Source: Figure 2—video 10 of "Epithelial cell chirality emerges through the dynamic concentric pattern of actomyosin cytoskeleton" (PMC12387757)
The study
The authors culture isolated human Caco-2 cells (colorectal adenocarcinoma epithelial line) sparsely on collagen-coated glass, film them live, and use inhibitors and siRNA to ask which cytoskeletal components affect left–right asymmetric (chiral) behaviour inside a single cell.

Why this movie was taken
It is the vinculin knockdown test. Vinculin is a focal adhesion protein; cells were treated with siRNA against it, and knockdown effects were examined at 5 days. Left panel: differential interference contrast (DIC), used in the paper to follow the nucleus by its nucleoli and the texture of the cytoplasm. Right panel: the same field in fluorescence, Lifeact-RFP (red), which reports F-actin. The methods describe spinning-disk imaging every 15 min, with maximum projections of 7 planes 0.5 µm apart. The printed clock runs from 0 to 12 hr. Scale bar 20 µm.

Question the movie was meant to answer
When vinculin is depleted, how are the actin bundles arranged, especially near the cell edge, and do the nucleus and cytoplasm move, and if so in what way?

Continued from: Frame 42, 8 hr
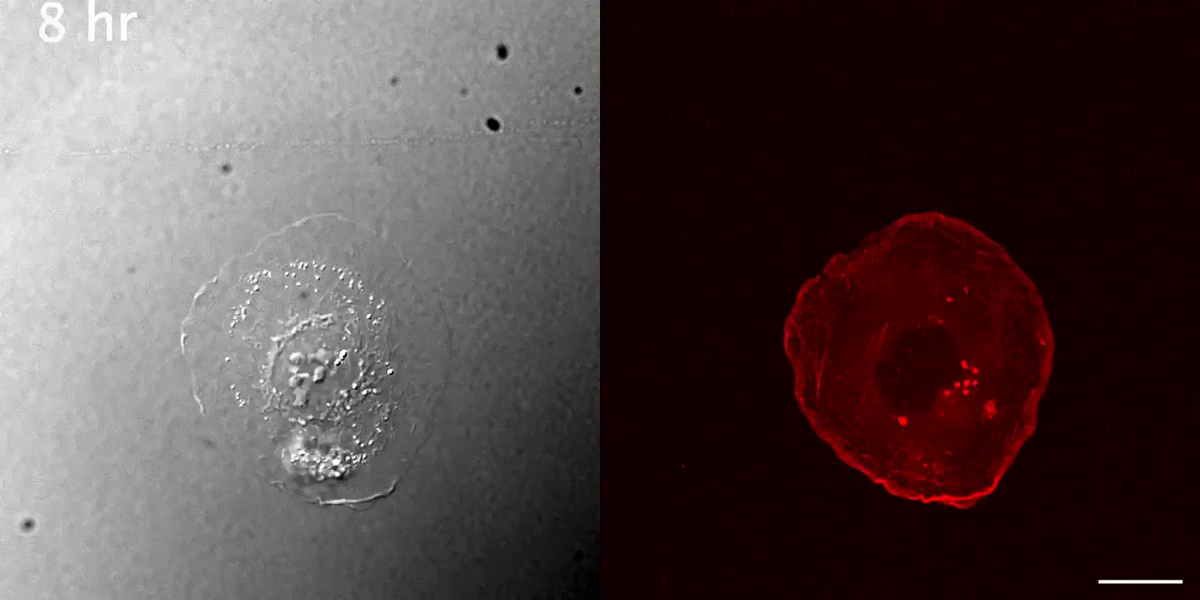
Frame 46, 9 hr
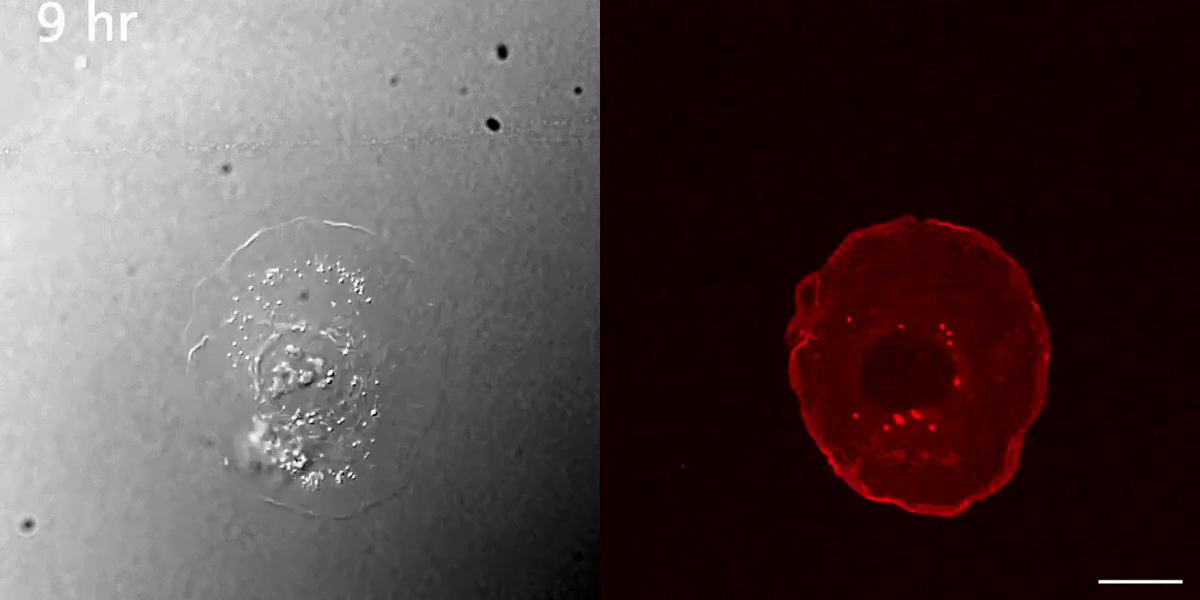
The nucleus picks up again, turning clockwise as displayed by about 33°, and its nucleoli and its rounded outline agree on this. The compact group of actin-rich puncta moves from the nucleus's lower right to beneath it, roughly a sixth of a turn or more if these are the same puncta. The nucleus drifts left only about 3 µm, too little to explain this sweep. Others appear at its upper right, so puncta probably form or enter the imaged planes there.

The lumpy mass also shifts roughly 10 µm left along the lower cytoplasm, nearly a twelfth of a turn clockwise, and briefly regains strong Lifeact signal before dimming. Its movement means that it is coupled to the cell's flow, but does not show that it lies inside: in the same study, beads stuck to the dorsal surface of a Caco-2 cell also circle clockwise, so a fragment gripped by the flowing cortex remains the simplest reading.

The steep left-flank bundles vanish while the upper-left margin folds into a looped ruffle and the lower edge advances. With few distinct bundles and no radial array, continued turning again favours drag from a finer actin network.

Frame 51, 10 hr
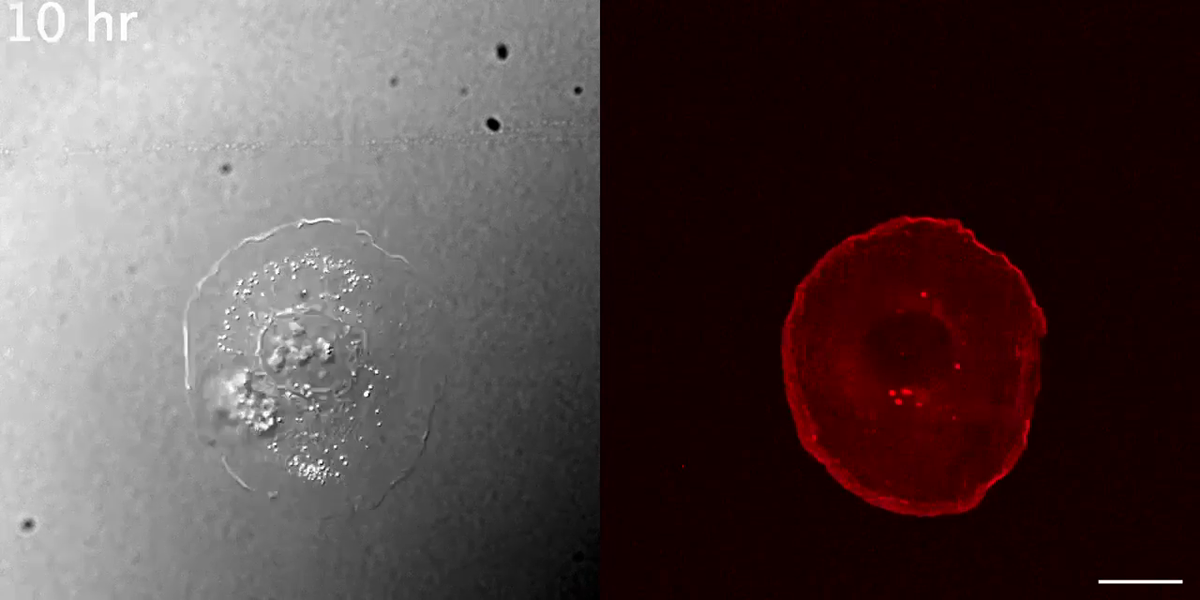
The peripheral cytoplasm keeps circulating clockwise, as displayed, but the nucleus has stopped turning: its nucleoli keep almost the same arrangement and orientation for about an hour. The lumpy mass meanwhile climbs about 10 µm from the lower cytoplasm toward the left flank, sweeping roughly a twelfth of a turn around the nucleus at nearly constant distance. The nucleus moves up by about two-thirds as much, which cannot account for the mass's sideways path. The granules at the cell's lower end barely advance, so the flow remains uneven.

A compact group of actin-rich puncta stays beneath the nucleus while those on its right side change number and position. With the nucleus itself still, this perinuclear zone has probably slowed too, although arriving puncta could be replenishing the group. The outer flow is therefore not tightly coupled to the nucleus.

The cell resolves the upper-left ruffle, and the upper-right margin pulls in, then refills, leaving a smoother, nearly continuous actin rim. Fine, steep bundles appear inside the right margin and fade again, without forming radial fibres. Circulation thus persists with transient bundles, still consistent with drag from a finer actomyosin network.

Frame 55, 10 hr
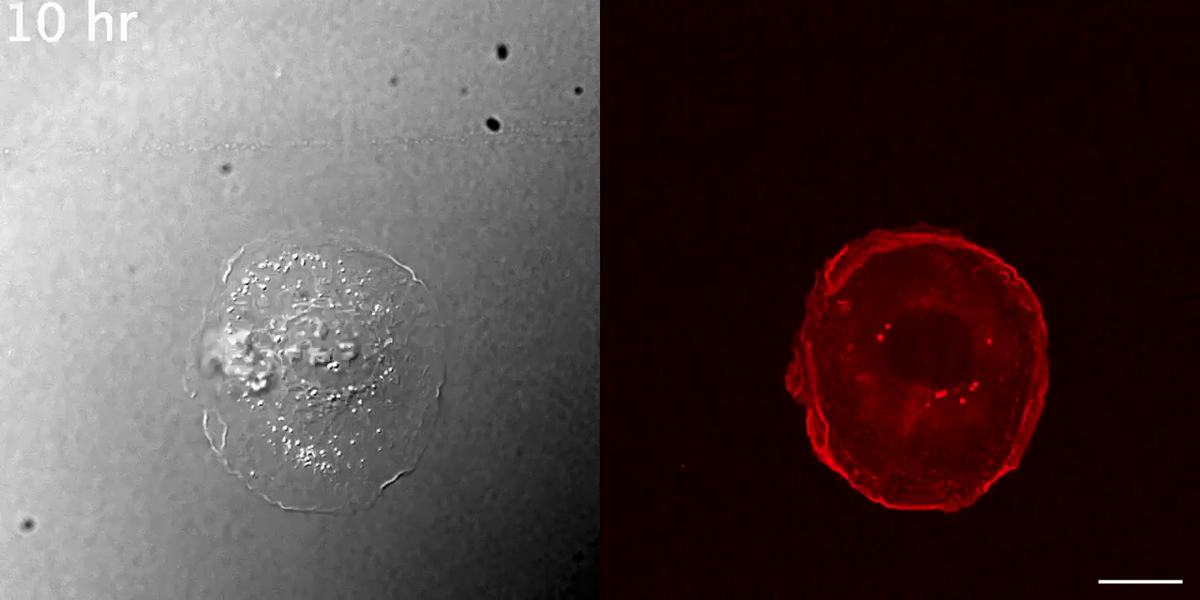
The cytoplasm circulates clockwise, as displayed, while the nucleus still hardly turns, by perhaps 10–15° at most. One actin-rich punctum passes from above the nucleus to its right side, another drops from the right flank to the lower right, and one on the left climbs from below to above nuclear mid-height, so the cytoplasm close to the nucleus is moving. The nucleus itself moves about 5 µm right, which cannot produce these opposite vertical movements. The lumpy mass rises another 10 µm or so, about a tenth of a turn around the nucleus. The puncta beneath the nucleus lag, however. The flow therefore slips past a nearly stationary nucleus, which something may be holding, or which the flow no longer grips evenly.

The margin becomes less even. A fold forms on the left, then folding appears at the upper left; one ruffle may be travelling clockwise, or separate ones may form. The cell ends with a strong actin band across its top and left, inside a fainter ragged fringe, and a slightly smaller outline. Lamellipodial actin is probably folding back and compacting into edge-parallel arcs, with no regular radial array.

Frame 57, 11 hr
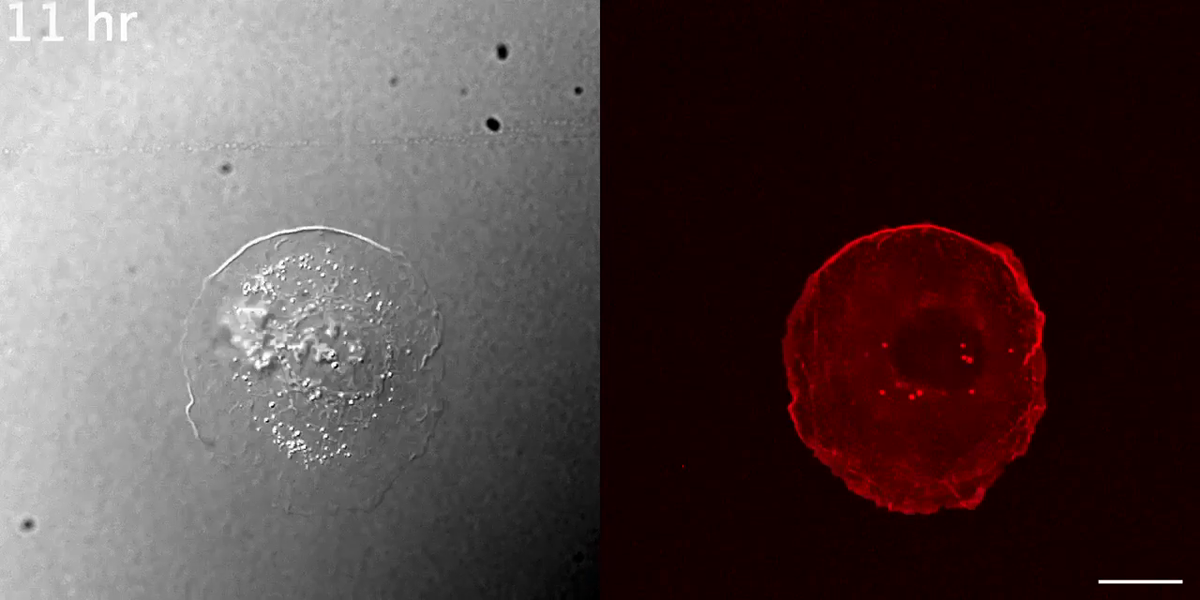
The peripheral cytoplasm still circulates clockwise, as displayed: the lumpy mass climbs another 5–6 µm along the left flank, roughly a twentieth of a turn around the nucleus, which itself drifts only about 2 µm right and turns by about 10° or less. Nearer the nucleus, the evidence is weaker. The actin-rich puncta beneath it first gather, then spread out, with some farther left, as clockwise flow predicts, but others now over its right side. Those could have risen from the group against the flow, or formed or entered the imaged planes there.

The strong band along the top and left was transient, so any compaction into arcs was short-lived. The upper-left margin folds briefly, then re-extends as a smooth, thin rim, and the left edge advances by up to about 4 µm, probably by renewed lamellipodial assembly. The right margin instead becomes ruffled and curls inward. Fine bundles appear along the left flank and obliquely inside the lower margin, but no radial array forms.

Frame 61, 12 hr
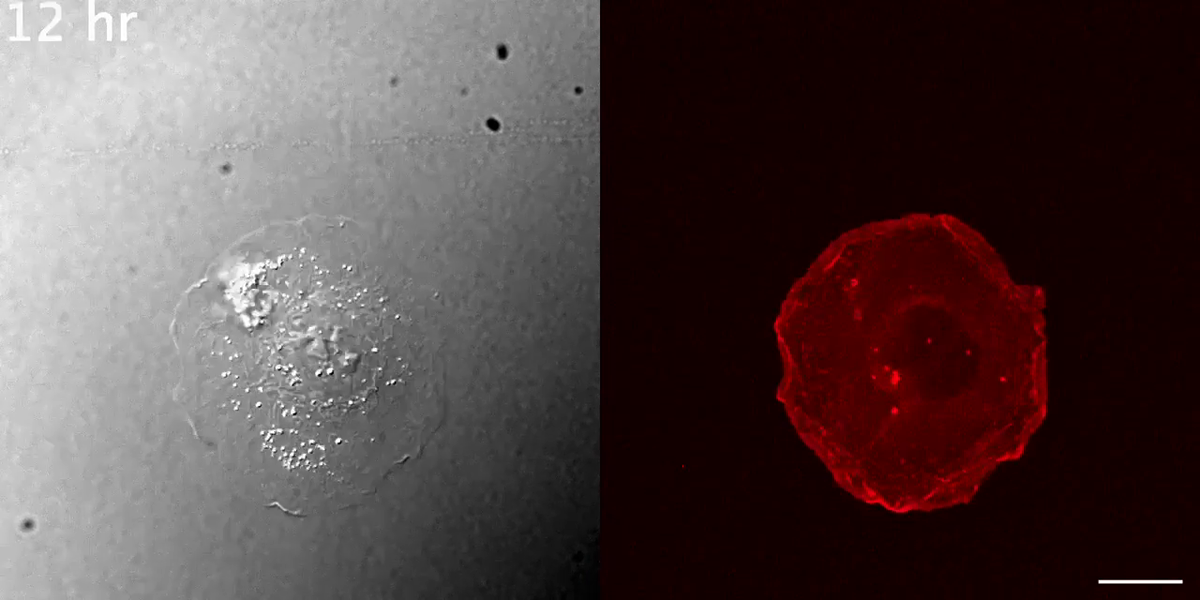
The interior is still circulating clockwise, as displayed, at the end of 12 hours, and the nucleus has begun to turn with it again. The oval, Lifeact-poor nucleus tips from nearly level to steeply down to the right, roughly a tenth of a turn, although its blurred nucleoli cannot confirm the amount. The actin-rich puncta on its right side appear to pass across its lower part to the left, favouring formation or entry there over counterflow in the last interval. Others gather at the lower left and stall. The lumpy mass, now carrying small Lifeact-positive spots, climbs about 10 µm, roughly a fifteenth to a twentieth of a turn, while the nucleus barely drifts; granules at the cell's lower end shift left.

The smooth upper rim breaks up: its left part folds back, a sharp overlap forms at the top, then protrusion refills it, leaving scalloped margins and a step at the upper right. Short edge-parallel bundles line the flanks and lower right, but no regular radial array assembles.

In this cell, then, sparse, short-lived bundles accompany one-way circulation that the nucleus follows closely early on and only intermittently later. If knockdown was effective, abundant vinculin is dispensable for it, probably because a finer actomyosin network supplies the drag; neither knockdown level nor that flow is shown.

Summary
Actin assembly at this cell's edge repeatedly pushes out and withdraws lamellipodia, while its interior turns clockwise as displayed and never clearly reverses. The nucleus turns about 85° per hour until just after clock 3 hr, slows to about 40° per hour around 4 hr, then makes roughly an eighth of a turn per 45 minutes until 6 hr. It has made about one and a third turns by 7 hr. Its rotation then falters: it makes short advances, including about 33° before 9 hr, hardly turns from just after 9 hr to just after 11 hr, and tips clockwise again at the end. Puncta and a lumpy mass show that the cytoplasm circulates throughout. The cytoplasm flows unevenly: some granules and puncta stall while others advance.

The initial straight chords are lost within hours, and later bundles are mostly short-lived and edge-parallel. Distinct bundles become scarcer, covering about 4–7% of the cell interior in the first 3–4 hours and about 1–2% after 7 hr. The cell also spreads from about 56 × 62 µm to 66 × 72 µm, roughly 40% more area, without migrating far. A fine, tangentially flowing actomyosin network probably drags the interior around, but neither myosin nor this flow is resolved here. In the same study's movie of a cell treated with siRNA for myosins IIA and B, the nucleus shows no net rotation in 7 hours, which supports a need for myosin II.

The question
After vinculin siRNA, this cell has sparse actin bundles: chords at 0 hr, then mainly transient bundles parallel or oblique to the edge, with a thin Lifeact-rich rim and no regular radial array (4, 7, 9 and 12 hr). No persistent concentric ring is evident either. The lack of a radial array need not reflect the knockdown: the study's untreated cell has none, and in other work non-keratinocyte epithelial cells on adhesive islands stop at a circular pattern (PMC6432717). That untreated cell does keep packets of oblique bundles around its margin, which become sparse here.

The nucleus and cytoplasm do move, rotating in one direction, clockwise as displayed. The untreated nucleus also turns clockwise, at about 84° per hour for 7 hours, so this cell starts at a normal pace and direction. The movie answers the descriptive question clearly for one cell. It only partly tests vinculin's role, because it shows no knockdown level, adhesions or viewing side, and no population frequency.

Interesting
1. The lumpy mass appears abruptly after 7 hr and moves slightly more than a quarter turn around the nucleus from 9 to 12 hr. It is probably a settled fragment carried by dorsal cortical flow: debris floats nearby, and beads on the dorsal surface of a Caco-2 cell in the same study circle the same way. A bleb or internal material is less likely. Its flickering Lifeact signal may be recruited actin or a change of focus. Membrane labelling, z-stacks and surface-bound beads would distinguish these.

2. The nucleus and the outer flow uncouple. Early on the nucleus turns several times faster than granules 20–30 µm out; from 9 to 11 hr it hardly turns while the mass advances about 30° per hour. Spreading might flatten the nucleus or change how the flow grips it, but this is a weak correlation in one cell. Micropatterns of different areas, with a nuclear label, a myosin reporter and disrupted nuclear–cytoskeletal links, would test it.

3. Actin-rich puncta repeatedly cluster near the nucleus, disperse and reappear. They could be actin on endosomes or other vesicles carried by the flow; the clustering is clear, their identity a guess. Markers for endosomes, lysosomes and Golgi, imaged with faster z-stacks and Arp2/3 inhibition, could separate transport from new assembly.

